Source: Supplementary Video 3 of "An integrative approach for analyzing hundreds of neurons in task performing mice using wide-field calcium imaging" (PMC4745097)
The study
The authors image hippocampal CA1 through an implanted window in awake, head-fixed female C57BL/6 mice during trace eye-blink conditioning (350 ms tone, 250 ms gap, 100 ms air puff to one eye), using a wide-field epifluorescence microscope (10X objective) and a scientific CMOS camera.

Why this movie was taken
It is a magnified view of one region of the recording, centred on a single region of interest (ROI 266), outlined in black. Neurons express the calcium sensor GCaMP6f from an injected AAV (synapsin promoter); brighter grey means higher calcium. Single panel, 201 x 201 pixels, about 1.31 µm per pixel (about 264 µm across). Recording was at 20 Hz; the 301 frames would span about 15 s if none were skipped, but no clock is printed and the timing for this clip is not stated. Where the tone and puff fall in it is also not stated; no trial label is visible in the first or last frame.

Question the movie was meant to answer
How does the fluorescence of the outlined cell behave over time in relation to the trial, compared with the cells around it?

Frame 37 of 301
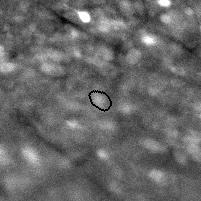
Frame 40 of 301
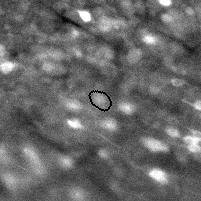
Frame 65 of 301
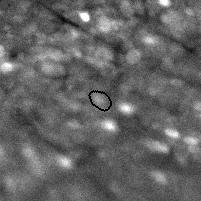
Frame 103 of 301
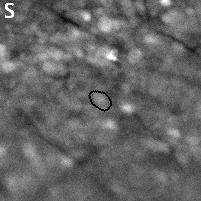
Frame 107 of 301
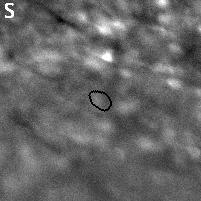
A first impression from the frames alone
The diffuse glow starts abruptly, leads many somata by about a frame, and recedes while they are still loading. In the notes the field steps up within one 50 ms frame (by about 13% at 280) with vessels keeping their contrast, then somata begin to climb and the glow falls within a few frames. A fast neuropil volley that precedes somatic calcium would be interesting, because it would make the glow a readout of the input to CA1. However, a fractional change shared by vessels and tissue is also what a flicker of excitation light gives. Selective soma bursts right after each flash argue against pure flicker, unless light or a shared disturbance triggers the activity.

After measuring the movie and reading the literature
A field-wide flash accompanies hippocampal cell bursts
In two short clips from one mouse hippocampus recording window, 6 of 7 large sudden brightenings of the whole picture come with a burst of many nerve cells and fade while those cells keep brightening, but a flash a full frame ahead of the cells is not established.

The field potential, lamp record and raw frames needed to settle the cause are missing. What can be counted is this. In two clips from one imaging window the whole picture brightens suddenly seven times in a large way, three here and four in Video 1; Video 2 is only a crop. In 6 of 7, far more cells rise than at any moment away from the flashes: 18-30 of 56 here against at most 17, and 109-141 of 346 in Video 1 against at most 53. The exception, frame 241, recruits 22 of 346, though it comes on top of the burst at 235.

The first reader was right that the glow is abrupt and short-lived. It rises 13% in one frame at 280, decays with a time constant of 4-7 frames, and falls while cell bodies keep loading in all three large steps here. At 180 it ramps over three frames.

The lead is less secure. I compared first significant frames with simulated cells that start exactly with the flash. Three of six events fit no delay (main 180 and 280, Video 1 235). Three fit a delay below a frame, 0.4-0.8 frames or about 20-40 ms (main 228, Video 1 36 and 198); only event 36 allows a full frame, and in 36 and 198 some cells started before the step. A general one-frame lead is therefore not shown, and a short lead in some events is not excluded.

The evenness is probably not biological. The step is nearly equal in 64 of 64 tiles, even outside the window. Frames were homomorphically filtered; if the frame mean is added back, as I infer, local haze becomes even glow (simulation). Contrast and noise tests could not exclude a lamp change. Decay, burst coupling and soma-like texture in the step frame, correlation 0.27-0.54 with nulls at or below 0.04, argue against it. Motion is unlikely. I favour synchronous population activity, about 70%, ripple-related or interictal-like; which tissue glows is untested.

The paper plots such simultaneous blips in Fig 3A without discussing them. Neuropil bursts that precede somata are known in striatum, and sharp-wave GCaMP6f signals in slices. This is a new case of a known kind. One lead remains: large flashes are absent for about 4 s after the tone in both clips, and Figs 3C and 4A show a sharp edge at 4 s, which could affect the negatively modulated cells (inference).

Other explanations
1. LED flicker, about 8%. For: even step in 64 of 64 tiles; step 241 lacks clear extra recruitment; contrast-gain and noise tests could not exclude it. Against: GCaMP-like decay in 6 of 6 fits, bursts in 6 of 7, soma pattern in the step frame in 3 of 3 tested.
2. Axial or lateral motion, about 8%. For: authors say z-motion is uncorrected. Against: residual shift under 0.5 px (after correction, so insensitive to z); exponential decay; silent Video 1 cells rise 17-28 counts.
3. Interictal-like events linked to GCaMP expression, about 12%, a subtype of real activity. For: 3-4 brief large events per 15 s, in the range of PMC5604087 (0.1-0.5 Hz). Against: that work is cortical and transgenic, with none in wild type. Not testable here.
4. Sharp-wave-ripple-related events: the likeliest physiological identity, untested without field potential.
5. Input volley ahead of somata: sub-frame delay in 3 of 6 events, none in 3 of 6. Open.
6. Event timed by the task or apparatus about 4 s after tone: Figs 3C and 4A show a sharp edge at 4 s in correct-trial averages, main step 180 is 3.95 s after frame 101, but Video 1's step at 198 is about 4.85 s. Open, low.

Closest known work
Nearest: PMC6338468 (opened), one-photon striatum: field-filling neuropil bursts precede soma signals and decay faster. Differs in region, cell type, sensor (GCaMP6s) and a lead of about 2 s. PMC6593119 (opened): GCaMP6f population signal of sharp waves in hippocampal slices, about 40 ms after LFP, attributed partly to neuropil; no in vivo soma timing. PMC5604087 (opened): brief wide-field flashes equal to interictal-like LFP events; transgenic cortex. PMC8064758 (opened): same lab and task, later subtracts local background for scatter. PMC5871355 (listing only): large one-photon background fluctuations. Left as new: only the in vivo CA1 instance and its event-by-event timing in 6 events.

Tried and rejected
Went against my reading: three of six delay estimates exclude zero, and at event 36 only 7 of 128 cells start in the step frame, so my earlier statement that slow rise explains the lead is withdrawn as a general claim; step 241 lacks clear recruitment; the 0.73 map correlation shrank to 0.54 with independent baselines. In the main movie silent cells are few (5, 12, 4) and at 180 their blip is variable (6.2, SD 8.3). Undecided: additive versus multiplicative pixel regression and contrast gain (unknown display offset), photon-noise scaling (compression). Rejected: fraction-of-peak lags of 0.9-2.6 frames, biased by slow rise. Repeated or spliced frames: none.

